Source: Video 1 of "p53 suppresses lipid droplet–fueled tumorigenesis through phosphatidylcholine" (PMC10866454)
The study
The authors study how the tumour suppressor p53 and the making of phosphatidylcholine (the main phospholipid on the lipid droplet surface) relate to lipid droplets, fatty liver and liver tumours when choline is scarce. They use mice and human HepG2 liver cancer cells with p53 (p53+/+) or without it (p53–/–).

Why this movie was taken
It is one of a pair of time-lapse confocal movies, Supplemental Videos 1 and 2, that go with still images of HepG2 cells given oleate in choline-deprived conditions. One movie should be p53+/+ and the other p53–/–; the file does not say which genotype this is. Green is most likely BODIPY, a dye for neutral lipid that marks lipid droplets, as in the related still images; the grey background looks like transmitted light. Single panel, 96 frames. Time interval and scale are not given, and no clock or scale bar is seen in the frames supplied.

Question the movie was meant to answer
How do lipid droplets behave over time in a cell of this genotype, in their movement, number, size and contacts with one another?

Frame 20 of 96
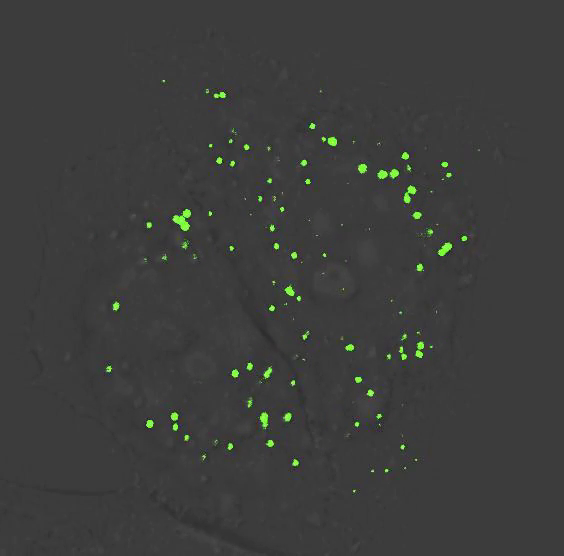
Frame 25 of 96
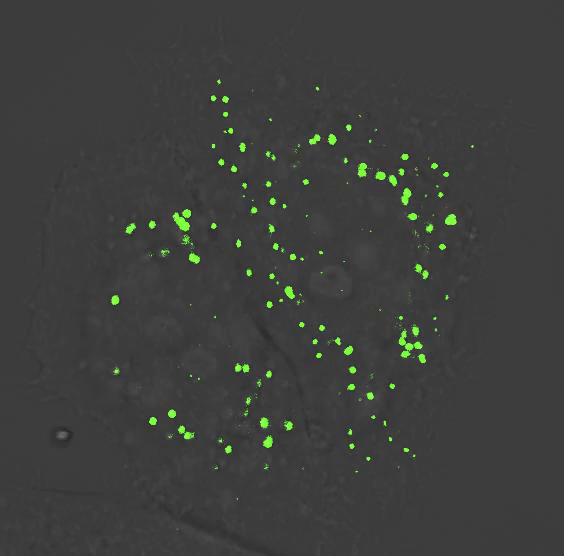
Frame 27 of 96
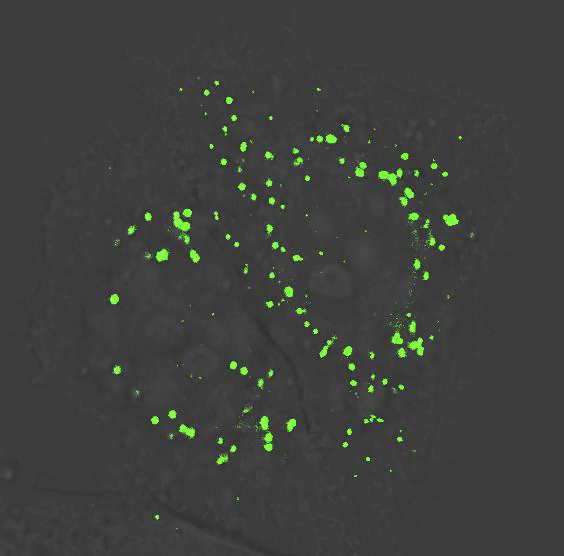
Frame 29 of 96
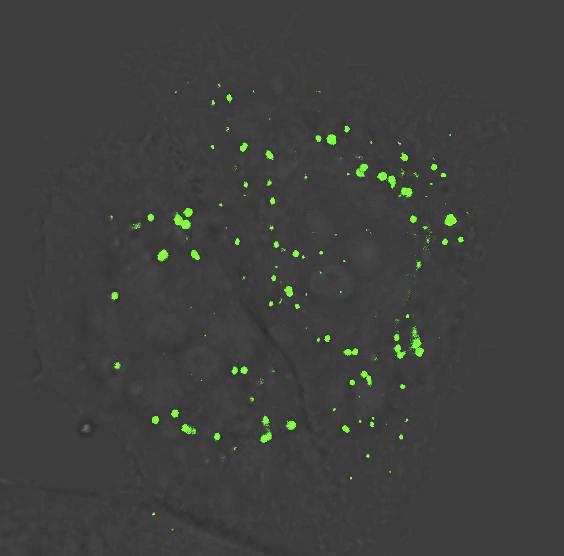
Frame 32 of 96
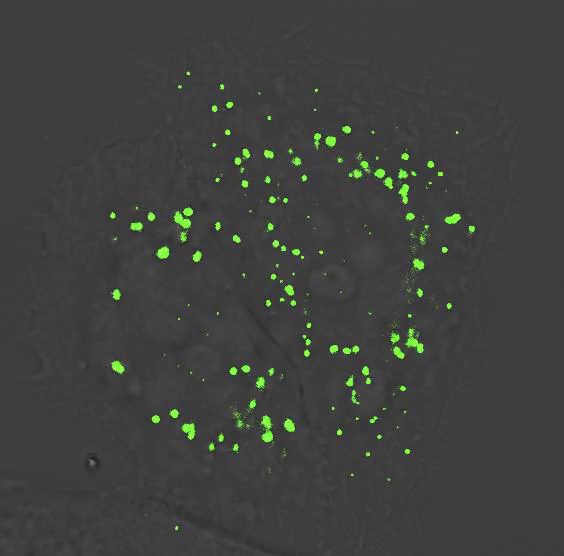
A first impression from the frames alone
A tiny BODIPY-positive spot stays within the nucleolar outline, a possible nuclear lipid droplet. Seen: a spot much smaller than the cytoplasmic droplets lies within the nucleolar outline from about frame 17 and is visible on and off later, clearest around frames 79-87, while cytoplasmic droplets rearrange around the nucleus. Known: oleate-loaded hepatoma cells can form nuclear lipid droplets, and these can recruit CCTα, the regulated enzyme of the CDP-choline route. Inference: in a choline and p53 study, a nuclear droplet would sit where phosphatidylcholine synthesis is controlled. A nucleolar position would be unusual. One focal plane cannot exclude a small droplet above, below or in a fold of the nuclear envelope.

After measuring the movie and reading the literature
Tiny fat-dye spot overlies a cell's nucleolus
In one liver cancer cell a very small fat-dye spot stays over the nucleolus for most of the movie, but a second spot that began over the same nucleolus was later left outside it, depth was not measured, and nuclear fat droplets are already known in these cells, so chance overlap is the likeliest reading.

The test that matters cannot be run: the movie has no depth information, no nuclear-envelope or nucleolar label, and no unstained control. What can be shown is one spot, over one nucleolus, in one cell.

Liver cells fed oleate store fat mostly in cytoplasmic droplets, and some also make small droplets in the nucleus. The first reader asked whether a tiny BODIPY spot within a nucleolar outline was one of these. The spot is real. It is found in 63 of the 80 frames from 17 to 96 and covers about 4 pixels, against 33 for an ordinary droplet. It is inside the segmented nucleolus in 61 of 64 detections. It drifts with the nucleolus, so it is not a hot pixel, and similar spots are almost absent off the cell.

What it means is weaker. Of six other measurable tracks of tiny spots over the same nucleus, three follow its drift without lying on this nucleolus and three do not. Following the drift therefore suggests coupling to the nucleus or its envelope, but gives no nucleolar address. More tellingly, a second spot is inside the nucleolar outline in 32 of 37 detections up to frame 48 and in none of 39 afterwards, because the nucleolus slides away from it. Overlap can be projection. Against chance, only 4.6% of random sites over the nucleus hold a spot for 50 or more frames; but there are several spots, and the chance of any one overlapping the nucleolus was not computed.

The paired movie also has a lasting spot over a nucleus, but between nucleoli, and there movement with the nucleus is not established. A dark dot in that region precedes the steady green spot, so sudden appearance may be a focus change (inference).

The paper uses the movies only for droplet coalescence. Fig 4D shows a green body in the nuclear area of one p53-/- cell without comment; the Fig 4G crops and the S9D reconstruction show no clear nuclear droplet.

Oleate-raised nuclear droplets in HepG2 are established (PMC5268491). Their lack of relation to nucleoli is stated there for control conditions only. Their recruitment of CCTalpha is published in Huh7 (PMC6349838). Serial electron microscopy shows that droplets partly surrounded by the nucleus are commoner than true nuclear ones (PMC3849021).

The observation stands; a nuclear or perinuclear droplet is plausible but unproven; a nucleolar droplet is unlikely. A z-stack with lamin and fibrillarin labels would settle it.

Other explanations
1. Cytoplasmic droplet above, below or in an envelope fold (about 35%, included above). For: no depth information; half of the other tiny tracks over the nucleus ignore its drift; EM of human liver found true nuclear droplets in 4 of 466 droplet-containing hepatocytes, against 60 with a nucleus deformed by or partly surrounding a droplet. Against: this spot follows the drift.
2. Droplet embedded in or bound to the nucleolus (about 8%). For: 61 of 64 detections inside, follows the drift, low per-site chance of such persistence. Against: 2.4 px relative wander, slope below 1, co-motion shared with non-nucleolar tracks, no repeat in Video 2.
3. Non-lipid BODIPY signal, autofluorescence or dye aggregate (about 13%). For: one channel, no unstained control, flicker, weak colour. Against: same apparent colour as tiny cytoplasmic spots.
4. Static artefact or noise (about 3%): contradicted by motion and empty background.
Formation of a new droplet at about frame 13-17 is not shown; it could be entry into focus. In Video 2 a dark dot precedes the steady green spot in the same region, but that they are one object is inferred.

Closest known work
Nearest: PMC5268491 (opened): oleate raises number and size of nuclear droplets in HepG2; nuclear droplets randomly distributed and 2-10% of all droplets. Same cell line, fatty acid and dye; differs in fixed cells with DAPI and z-planes, and no p53 or choline test. What is left as new here is only one live record of a spot overlying a nucleolus, with no proof of a nucleolar site.
PMC6349838 (opened): nuclear droplets in Huh7 and HepG2; in Huh7 they recruit CCTalpha and raise phosphatidylcholine synthesis, with live LBR imaging. The markers are missing here.
PMC3849021 (opened): serial EM separates true nuclear droplets from droplets partly surrounded by the nucleus.
PMC8846306 (opened in passages): review; the passages found link nucleoli with PML caps, not nuclear droplets.
PMC7266991 (opened in passages): nuclear droplets with CCTalpha in U2OS.
PMC11077042 (abstract only): nuclear droplets in Caco2.
Three searches for nucleolar lipid droplets found no matching paper.

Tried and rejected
Hot pixel or noise: rejected by motion and empty off-cell background. Co-motion as proof of a nucleolar site: rejected, because 3 of 6 other tiny tracks co-move off this nucleolus. Automatic tracking of the Video 2 dark dot failed, staying at its first position; per-frame extrema were used instead, and later dark values may be compression ringing beside the green spot. In Video 2, co-motion with the upper nucleolus is not established: r 0.64 and 0.43, relative SD 3.6 and 3.7 px against absolute SD 4.2 and 2.8 px. Not done: z position, lamin and fibrillarin labels, unstained control, chance of any one of several spots overlapping the nucleolus, genotype comparison (one movie each). Frame interval and pixel size are unknown.

